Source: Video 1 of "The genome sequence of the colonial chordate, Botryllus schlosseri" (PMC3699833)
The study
The authors sequence and assemble the genome of Botryllus schlosseri, a colonial tunicate, and compare its genes with those of other species, including genes linked to blood and immunity. A colony holds adult zooids, primary buds and secondary buds, connected by shared blood vessels within a gelatinous tunic; the vessels end in finger-like ampullae. Compatible colonies can fuse their vessels, forming a chimera.

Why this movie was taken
It illustrates the living vascular system alongside the genome work. It is a compilation of sections lettered a to e: (a) time-lapse of vessels and ampullae in a chimera of a mother colony and its offspring; (b) ampullae and buds; (c) zooids of the old and new generations; (d) the heart of a primary bud in a different colony; (e) a vessel shared by two allogeneic, compatible colonies. Printed labels include zooid, bud, ampullae, bv (blood vessel) and fused (the fused offspring). The first frame is greyscale, the last in colour; no fluorescent marker is mentioned. Frame interval, playback speed and scale are not given.

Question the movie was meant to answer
How do the blood, vessels, ampullae, heart, buds and zooids behave over time in living colonies?

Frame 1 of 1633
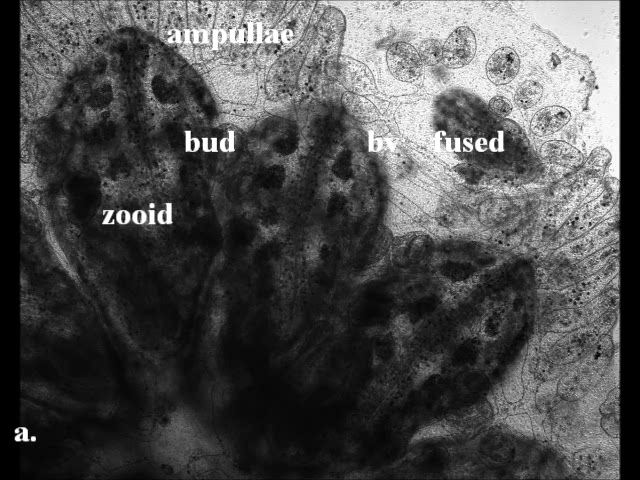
A *Botryllus* colony works as a set of cloned bodies on one circulation, and here the mother's blood system has been joined to that of her offspring. Large, opaque adult zooids converge on a common centre, probably around their shared outflow siphon, with small buds at their flanks. Each zooid filters food and has its own heart; in this species the hearts periodically reverse, pushing blood through vessels in the transparent tunic. Those vessels end in ampullae, contractile sacs that help move blood, hold blood cells and meet neighbouring colonies. From other work, colonies sharing at least one allele at the fusion locus can join vessels, so an offspring is normally compatible with its mother.

The chimera looks intact: the small fused offspring sits among rounded ampullae near the tunic edge, next to the mother's crowded, elongated ones. Dark granular cells, probably pigment cells among other blood cells, fill many ampullae, so these are stocked with blood. The adults are still full-sized, with no obvious shrinkage of the kind seen at takeover, when buds replace the old generation. A single frame cannot show flow or exchange between partners; the time-lapse can test whether ampullae pulse and how blood cells move through the vessels.

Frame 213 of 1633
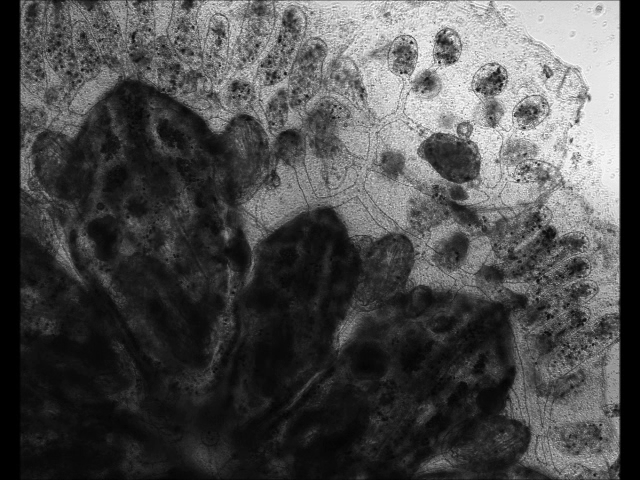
The colony is changing generations: the mother's adult zooids contract while the buds at their flanks enlarge. The middle zooid draws back toward the system's centre and narrows, leaving clear tunic where its body lay. The neighbouring buds swell from small bumps into rounded lobes, so this is growth as well as uncovering. The offspring's ampullae hold their places, so the withdrawal is not a change in magnification. This fits the approach to takeover, when, from other work, old zooids die by apoptosis and phagocytes recycle their material for the buds (PMC9720745); neither process is visible here.

The vascular bed is already contracting and refilling. The mother's ampullae narrow into separate, slender fingers several times and fatten again in between, and early on the longest ones draw back from the tunic edge. Narrowing probably squeezes out plasma and packs the pigmented cells, which would explain why the ampullae look denser late on. The pictures are probably too far apart to show the true rhythm.

The fused offspring's zooid shrinks early into a compact, dense body and then changes little, with a small vesicle beside it that may be its bud. It could be following the same cycle or being resorbed by its partner. Branching vessels persist around it.

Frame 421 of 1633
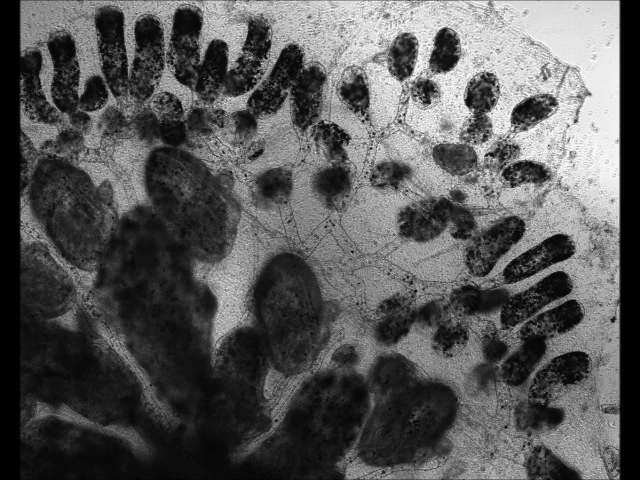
Takeover is now well under way across the mother's colony, with the adults regressing in a staggered order. The middle zooid, already shrunken, dwindles further; the zooid on the offspring's side collapses next, and the largest holds its outline longest before narrowing quickly late on. Part of this is muscular: the middle zooid, and later the one on the offspring's side, each squeezes briefly into a dark, narrow column and then partly widens again. The buds grow into separate oval bodies, several with small lobes that are probably the next bud generation. Apoptosis and phagocytic clearance, known from other work, probably drive the regression, though neither is resolved here.

The ampullae pulse across the whole chimera. Mother's and offspring's sacs narrow and refill together about seven times, which shared blood pressure or signals through the vessel wall could coordinate; the pictures are probably too sparse to give the true rhythm. Over these cycles the sacs also become lastingly fuller of dark granular cells, so blood cells probably accumulate there, perhaps including phagocytes loaded with zooid debris.

The offspring's body tends to swell when the ampullae narrow and slacken when they refill, as if blood squeezed out of the sacs enters its body spaces. It still becomes smaller and paler overall, and the vesicle beside it is no longer evident; with no replacement bud growing, resorption becomes more likely, but is not proven.

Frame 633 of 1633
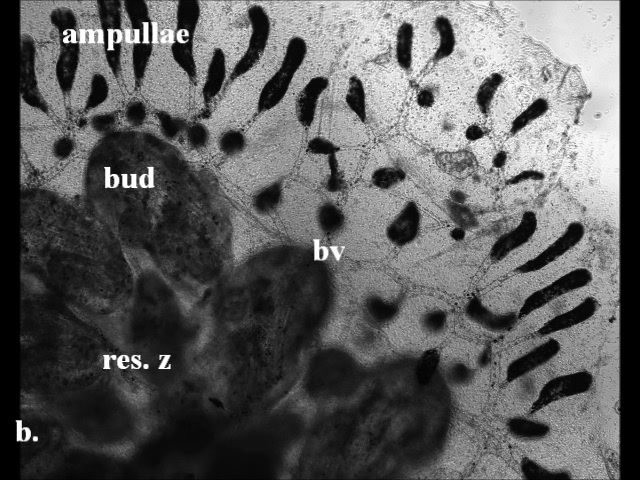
Takeover nears completion in the mother's colony, with the buds expanding into the space the old generation gives up. The zooid labelled "res. z", the resorbing zooid, dwindles from a broad dark mass to a small remnant wedged between them. The buds become large ovals that press together around the common centre, and faint striping inside them may be their developing branchial baskets.

The ampullae keep pulsing together across mother and offspring. They narrow and refill at least five times, and the last contractions are the strongest, leaving thin, almost black fingers on stretched stalks. Contraction probably expels plasma and packs the remaining pigmented cells, so part of the darkening is reversible concentration, on top of the lasting accumulation. From other work, old hearts keep beating through takeover to distribute the remains of regressing organs (PMC2753633), so ampullar pumping probably adds to heartbeat.

The offspring's oval body, probably its remaining zooid or bud, acts at first as the counterpart of this pump. It swells into a pale, clear-walled sac when the ampullae narrow and slackens when they refill, and this alternation becomes unclear as it shrinks. By the end it is a pale, crumpled remnant while its ampullae and vessels persist. This strengthens the case for resorption of its body without loss of its vasculature.

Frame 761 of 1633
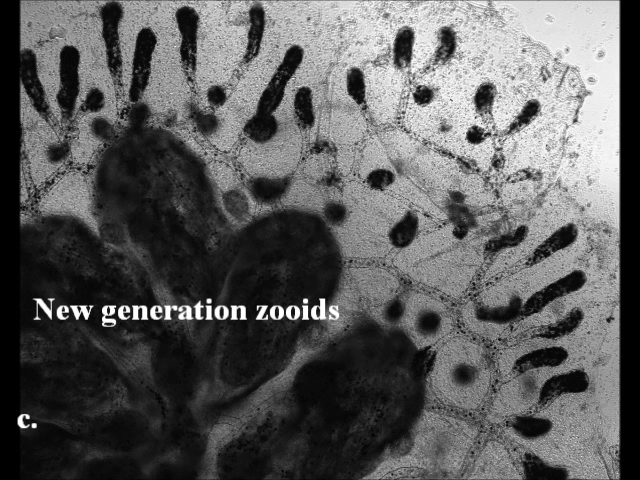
The new generation takes over as the colony's working zooids, and the vessels carry more blood cells. The former buds lengthen, taper toward the common centre and separate into a radial system, while the old zooid's remnant dwindles to a narrow dark strip between them. On the flank of one new zooid, a small rounded vesicle becomes distinct, probably a bud of the next cycle, so renewal would already be staged.

The ampullae swell and narrow about three times more, in mother and offspring alike, continuing the repeated pumping across a shared circulation. By the end, many are shorter or less densely packed, while the vessels between them widen and fill with dark cells. Blood is probably shifting from ampullae into vessels, perhaps as the new zooids' hearts strengthen flow, though no heartbeat is resolved here.

The offspring's crumpled body dwindles to a small spot on a vessel and is then no longer recognisable, yet its vessels and ampullae remain filled and active, probably sustained by the mother's circulation.

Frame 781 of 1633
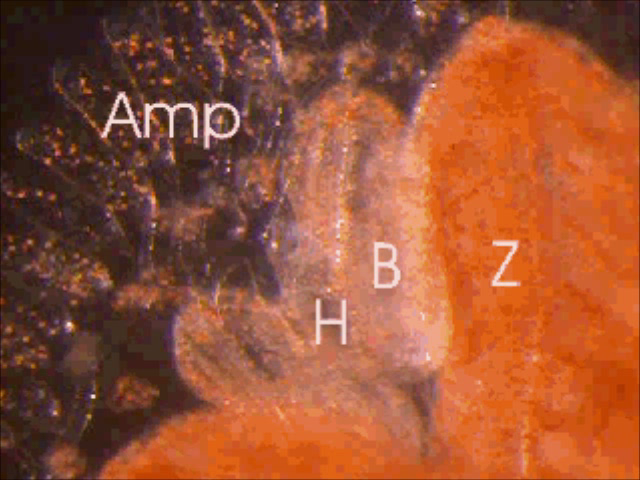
The chimera's vascular bed pulls back around its new zooids, after a stretch in which it barely changes. The outer fingers of both partners give way to small rounded sacs close to the zooids, and most vessels between them are no longer visible. The zooids broaden, with pale granular patches inside. The switch is abrupt, so time was probably skipped. Ampullar contraction, vessel remodelling or stress could each explain the withdrawal, and blood may have moved into the zooids. The offspring's vessels, which I described as sustained, are now reduced to scattered remnants, so their survival may have been only temporary.

The movie then moves to a different colony, where a translucent primary bud (B) lies beside densely pigmented adult zooids (Z) and ampullae (Amp) holding pigmented cells. Fine parallel bands in the bud probably mark its developing branchial basket. Its heart (H) lies near the base; from other work, bud hearts beat before takeover, adding pumps to the shared circulation, but one view cannot show the beat.

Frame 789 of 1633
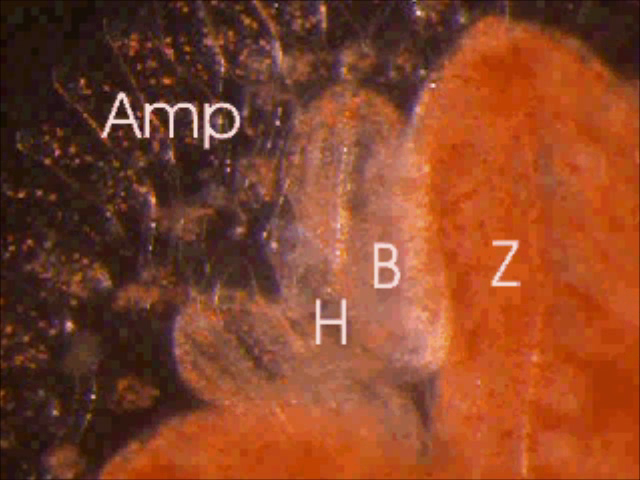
The bud, adult zooids and ampullae show no visible biological change over this short interval. Individual pigmented cells keep the same places inside the ampullae, and the bud's wall does not shift. Everything dims together at the end, printed labels aside, so this is a change in exposure or a fade rather than blood leaving the tissue.

The stillness does not show that circulation has stopped. The printed mark lies over the heart region itself and hides most of it, and the interval may be shorter than one beat. The pigmented cells may simply be settled or attached inside the ampullae. What the view does establish is the anatomy: the heart region lies where the bud's base meets a smaller translucent, banded lobe, perhaps another bud, close to both adults. Whether the bud's heart already pumps remains open until the tissue moves.

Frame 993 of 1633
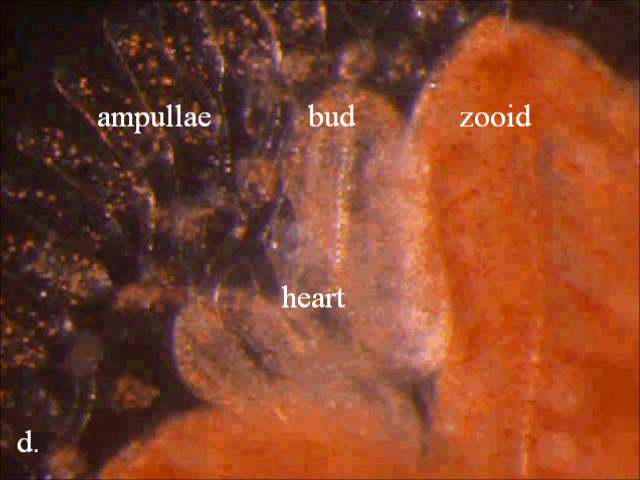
The bud's heart is beating, well before this bud takes over as an adult. Just below the heart label, where the bud's base meets the smaller lobe, lies a short, darker oblique tube. Along it a bright band travels again and again from the end facing the ampullae toward the bud's base, probably the ring of contraction passing along the tube and emptying the dark lumen ahead of it. This is peristalsis, the way tunicate hearts pump (PMC5160921), and in this species the bud's heart is known to start beating before most of its other organs differentiate (PMC2753633).

About ten waves pass, all in the same direction. At first they follow one another every 16 to 17 movie frames, each taking most of that interval to cross the tube. The last few come more slowly, about 22 to 27 frames apart, and then the tube lies still to the end of the interval. The true rate is unknown because the playback speed is not given.

The pale patch higher on the bud's flank shows no such wave, so it is not the pump. The adult zooids, the bud's banded wall and most pigmented cells in the ampullae keep their positions. Those cells may be settled or attached to the wall while plasma and smaller, unpigmented cells pass unseen.

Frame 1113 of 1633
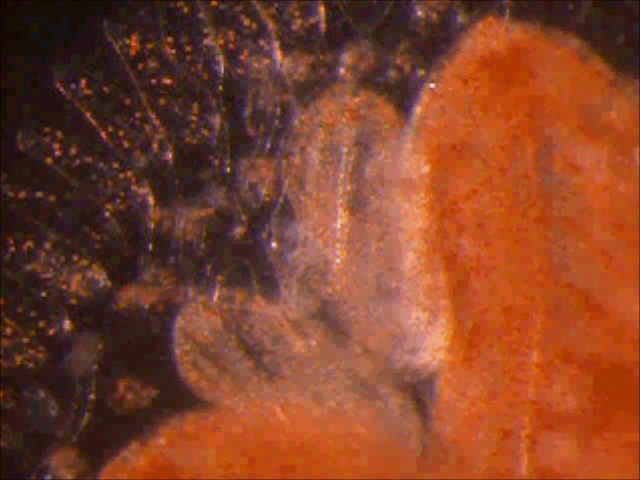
The bud's heart reverses: after its pause it starts again with the waves running the opposite way. The bright band now appears at the end near the bud's base and travels up the tube toward the end facing the ampullae. Three such waves pass, far apart, with roughly 55 and then 35 movie frames between them instead of 16 to 17, and the tube is still in between and after the last one. Slowing, a pause and then waves from the other end suggest that the pacemaker at one end gave way to the one at the other, although nothing here reports electrical activity.

Reversal is general among tunicates, typically every few minutes, and in the solitary ascidian Corella it reverses the flow through the whole body (PMC5160921). Here it should make the bud draw blood from the side it had been filling, but no blood cells can be followed into or out of the heart to confirm that.

Once the labels clear, the tube is seen whole as a dark oblique streak between the bud's body and the smaller lobe. The ampullae keep their outlines and most pigmented cells stay put, so the bud's pumping, in either direction, does not visibly displace them. The interval is much too short to show growth or takeover.

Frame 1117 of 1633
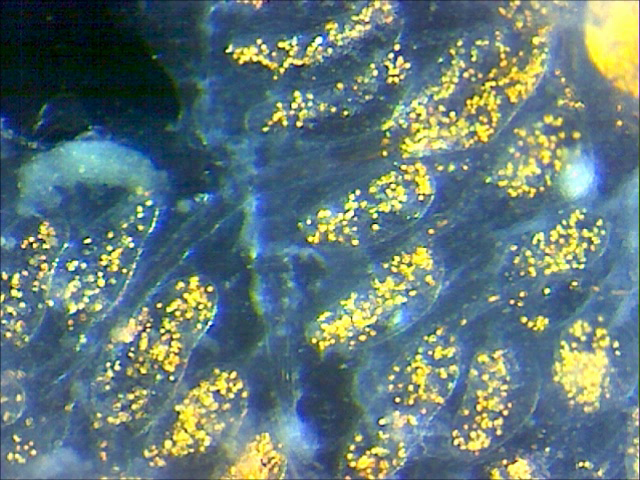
The movie leaves the bud with its heart at rest after the reversed beats and turns to what is probably the last case: two allogeneic but compatible colonies in contact. Two fields of ampullae lie on either side of an irregular seam, which is likely where the tunics meet, and part of an opaque zooid sits behind one field. Each ampulla is a thin-walled epithelial sac, and at this magnification its pigmented cells resolve as separate rounded bodies, crowded in some sacs and sparse in others. This fits blood cells suspended or loosely clustered in plasma.

Fine strands run obliquely toward the seam, but none can yet be identified as a shared vessel. No dark necrotic spots mark the boundary; from other work, these form when incompatible colonies reject each other. Their absence agrees with compatibility without proving fusion. A hazy pale cap over one ampulla's tip is unexplained, perhaps tunic material. Only pigmented cells crossing between the two sides would demonstrate shared blood, and one view cannot show that.

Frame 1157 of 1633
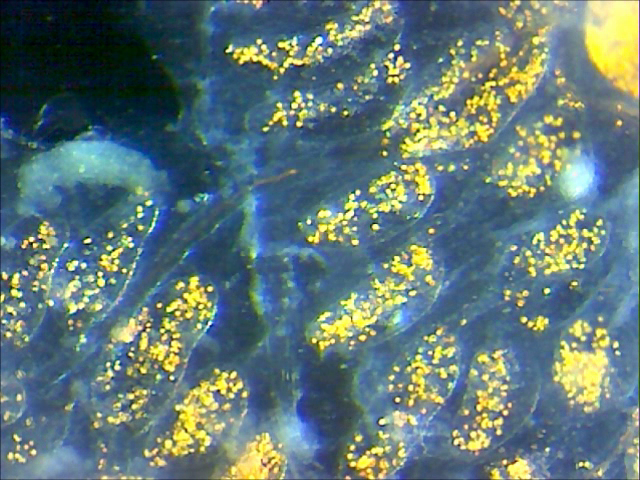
Blood is flowing along a narrow channel from the zooid's side toward the boundary between the two colonies, making this the best candidate so far for their shared vessel. A short, bright streak, probably one or a few pigmented cells blurred by speed, appears beside an ampulla on the zooid's side and advances step by step along the channel until it reaches the seam. Its positions form an orderly series along one line, so this is probably the same small group of cells, moving toward the other colony. The channel lies in line with a strand I could not previously identify as a vessel, and fainter brownish traces along it suggest flow continues beyond the seam, which would make the two a vascular chimera. The cells have not yet been seen to cross.

Shorter streaks also pass between other ampullae, while most pigmented cells inside the ampullae stay put. Vessels therefore carry rapid flow past sacs where cells linger, perhaps settled or attached to the wall. The ampullae themselves do not visibly contract, so heartbeat probably drives this flow, though no heart is in view.

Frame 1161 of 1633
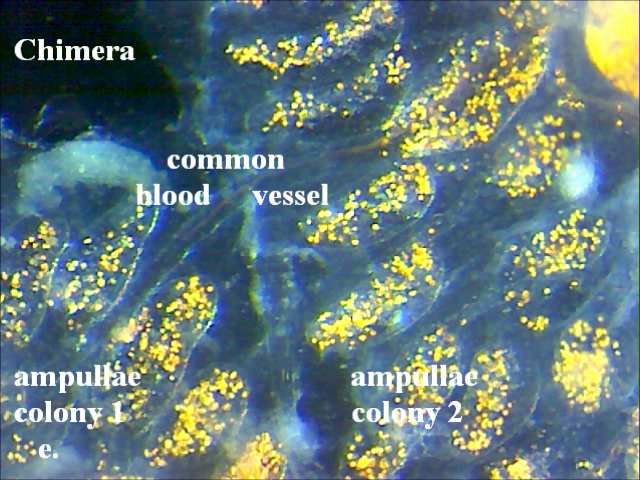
The two colonies share one circulation: the labels identify the channel crossing the seam as a common blood vessel and the two fields of ampullae as colony 1 and colony 2, confirming the vessel I had only proposed. The streak that had reached the seam gives way to a fainter brownish trace in the strand leading into colony 1, as expected if those cells have crossed, while a new streak appears beside colony 2's ampullae. Flow therefore probably runs from colony 2 into colony 1, though the cells are too blurred to be identified individually on the far side.

The streaks then stay exactly in place as the labels appear, so this is a held image rather than blood stopping. From other work, such a connection lets circulating stem cells seed the partner colony, with possible replacement of its tissues or germline. Nothing here shows that exchange, and the ampullae do not visibly change.

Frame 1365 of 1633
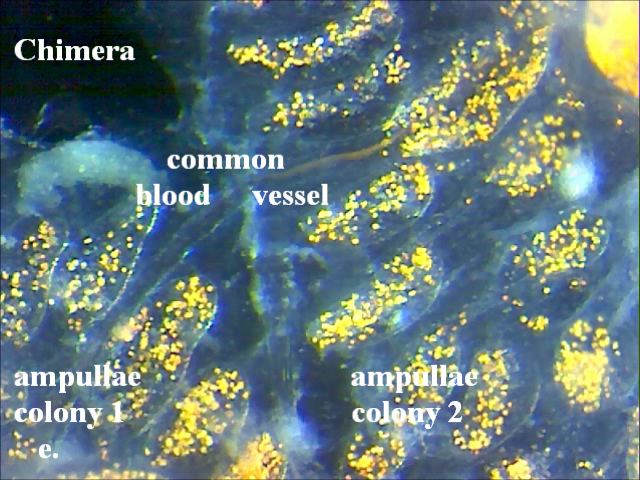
Blood keeps running through the shared vessel from colony 2 into colony 1, in bursts rather than as an even stream. A burst repeatedly appears as a streak of pigmented cells beside colony 2's ampulla, lengthens to the seam, and is then replaced by a trace in colony 1's strand while colony 2's side thins out. One broad, dense burst shows this most clearly, filling colony 2's stretch and then lighting up the strand in colony 1. Between bursts the vessel fades almost to nothing. The interval ends with a long, continuous trace reaching from colony 2 toward the seam. No single cell is followed all the way, but the order is the same each time, so one-way flow is likely here.

In smaller vessels between colony 2's ampullae, passing cells look elongated at some moments and nearly round at others, which suggests their speed varies. Heartbeats out of view probably drive this pulsing, but uneven packing of cells could contribute.

The ampullae keep their outlines, and most of their pigmented cells stay put with only slight jostling. They act here as side reservoirs, with no visible contraction driving the flow.

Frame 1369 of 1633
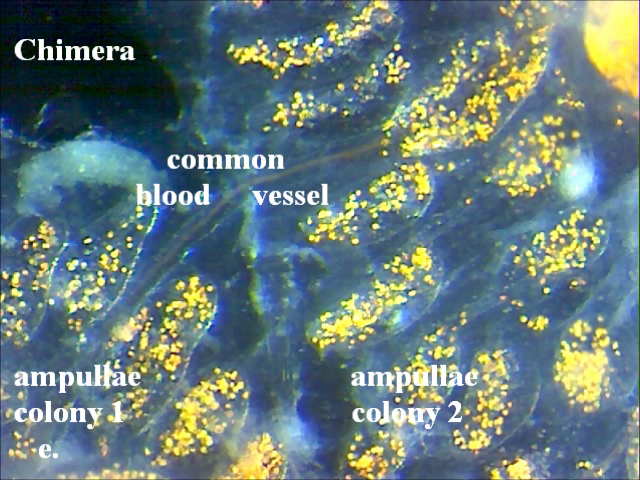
One more burst of blood runs through the junction from colony 2 into colony 1. The streak of fast-moving pigmented cells, which had ended short of the seam on colony 2's side, becomes a fainter but longer trace that crosses the seam and follows the strand between colony 1's ampullae. Cells spreading out from colony 2 into colony 1 would explain both the lengthening and the fading, in the same order as the earlier bursts. No single cell can be followed, however, so the trace may also include different cells already on the far side.

The pigmented cells inside the ampullae stay put and the sacs keep their outlines, so no ampullar squeeze accompanies this burst. A heartbeat out of view probably supplies the pressure. From other work, Botryllus hearts reverse periodically (PMC2753633), so this direction need not be lasting.

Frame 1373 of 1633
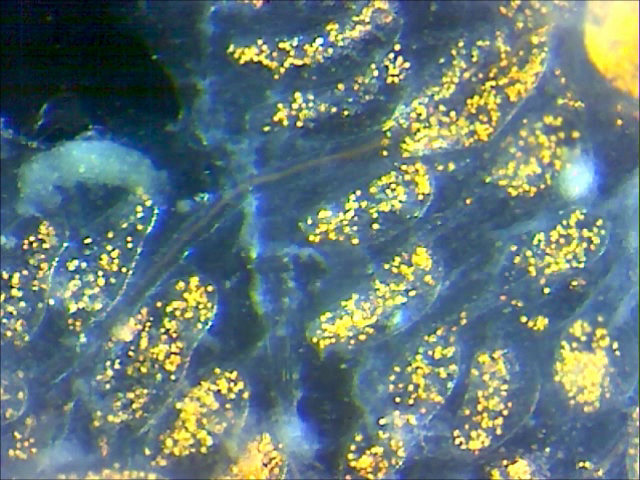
The shared vessel still holds an unbroken line of blood between the two colonies, with no visible change. With the labels gone, the junction itself can be seen: the brownish trace emerges beside a colony 2 ampulla, crosses the seam without a gap, bends slightly there and continues between colony 1's ampullae. It is crisp in colony 2 and fainter in colony 1, where it runs inside a wider pale strand, probably the vessel's wall and surrounding tunic. A continuous trace suits many pigmented cells blurred by speed along one open channel, rather than two vessels that merely end side by side.

The trace neither advances nor retreats, but this interval is very brief and is probably one held image. It therefore neither supports nor weakens flow from colony 2 into colony 1, and it cannot show that flow has stopped.

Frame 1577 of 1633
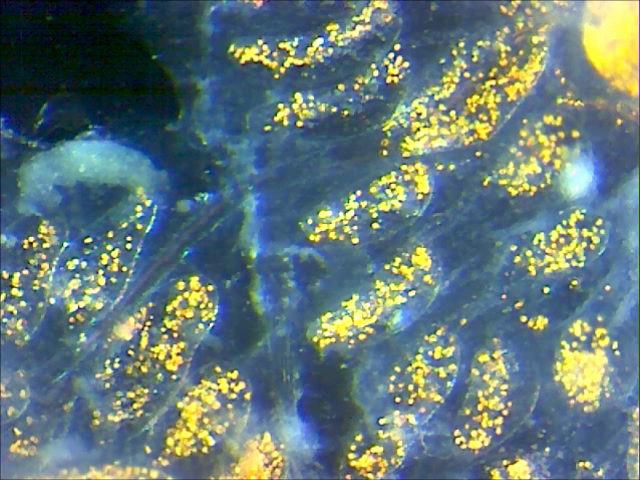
Blood passes through the shared vessel in repeated pulses, each running from colony 2 into colony 1. The unbroken trace fades, then a short, bright streak appears beside colony 2's ampulla, reaches the seam and gives way to a trace in colony 1's strand, after which the vessel is nearly clear again. Several further pulses follow in the same order, some overlapping so that the trace spans both colonies at once. In between, blurred cells also move on down colony 1's strand, away from the seam and into its ampullar field. By the end colony 2's stretch has largely cleared while a faint trace stays in colony 1.

The channel therefore empties and refills, so the continuous line was one phase of a pulse. Individual cells are not identified across the seam, but no sequence runs the other way, which makes a reversal within this interval unlikely.

Streaks still pass near colony 2's zooid as the shared vessel clears, so circulation has not stopped generally. The ampullae hold their outlines and most pigmented cells stay put, so intermittent heart-driven pressure, or patchy packing of blood cells, is likelier than ampullar squeezing.

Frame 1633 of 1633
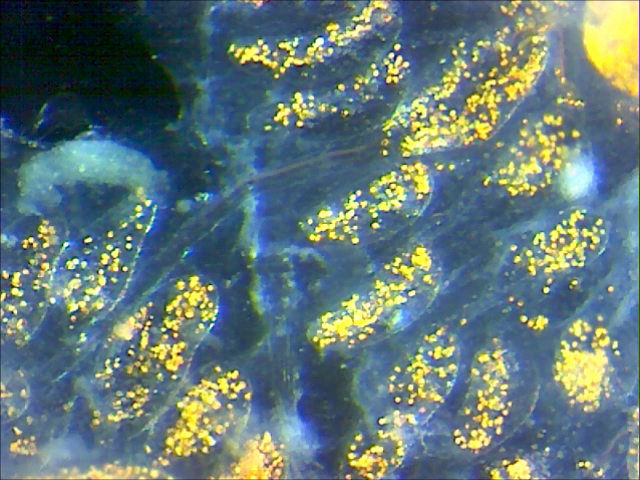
Blood refills the shared vessel from colony 2's side, so the two circulations remain joined, with flow arriving in pulses to the end of the movie. The last trace first lingers in colony 1's strand, then a short streak of blurred pigmented cells reappears beside colony 2's ampulla. Both then nearly clear, and the channel stays faint until a long trace reaches from colony 2's ampulla to the seam and just past it. Colony 1's strand beyond the seam holds little pigment at that point, which suits a new pulse entering from colony 2, in the same direction as the earlier ones. The movie ends before this last pulse can be followed into colony 1.

Vessels beside colony 2's zooid also carry streaks that come and go, out of step with the shared vessel, so blood is probably being routed unevenly among branches. The ampullae keep their shape and most pigmented cells stay put, again favouring heart-driven pressure. Mixing of cells, and any lasting chimerism, is not shown directly.

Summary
A *Botryllus* colony keeps cloned zooids on one blood system, so bodies can be replaced while the circulation remains. In the mother–offspring chimera, full-sized adults (frame 1) regress in a staggered order while flanking buds grow into new zooids (frames 213–761). From other work, apoptosis and phagocytosis clear old zooids; neither is resolved here. The ampullae of both partners narrow and refill together many times, concentrating pigmented cells as they contract. The offspring's body at first tends to swell as the ampullae narrow, then dwindles away, while its vessels and ampullae persist through frame 761; by 772, after a probable time skip, the vascular bed has largely withdrawn.

In another colony, a primary bud's heart beats by peristalsis. About ten waves run one way along the tube (frames 790–970), slow and stop, and three slower waves then run the opposite way (995–1099). In the compatible pair, a common vessel crosses the colony boundary (frames 1117–1633). Pulses of blurred pigmented cells pass along it from colony 2 into colony 1, while most cells inside ampullae stay put. Hearts out of view probably provide the pressure.

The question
The movie answers most of this. It shows adults being replaced by buds (frames 1–761) and ampullae of both partners pulsing together (clear from 238 to 761). It shows a bud's heart beating, pausing and reversing (790–1099), well before that bud could take over. It shows blood moving in the common vessel: a streak advances to the seam (1135–1156), and later pulses pass from colony 2 across the seam into colony 1 (for example 1279–1291, 1321–1327 and 1405–1417). One-way flow over this clip is therefore strongly supported, although no individual cell is identified on both sides. Without a time scale, beat and pulse rates cannot be given in real time, and the time-lapse is probably too sparse to show the true ampullar rhythm. Lasting exchange of cells is not shown.

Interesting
1. The offspring's vasculature outlasts its body (frames 633–761). The mother's circulation may sustain it, or vessels may simply regress later. Persistence is clear; its cause is uncertain. Genotyping the vessel wall and blood, and severing the connection, would test this.

2. Ampullae narrow together in both partners (frames 238–761), and the offspring's body tends to swell as they do so until about 560. Blood may be squeezed from the sacs into the body spaces, and shared pressure or signalling through the vessel epithelium could coordinate the partners. I am sure of the synchrony, fairly sure of the opposite swelling, and not of the mechanism. Pressure recording, calcium imaging and temporary vessel occlusion could separate these possibilities.

3. One bud's heart reverses (around frame 995), yet in the other pair flow through the common vessel keeps one direction throughout the clip (1135–1633). The clip may be too short to catch a reversal, or many hearts acting out of step may leave one colony with a steady pressure advantage. The reversal is clear; the rest is a guess. Filming several hearts and the common vessel together, for many reversals, would test it.

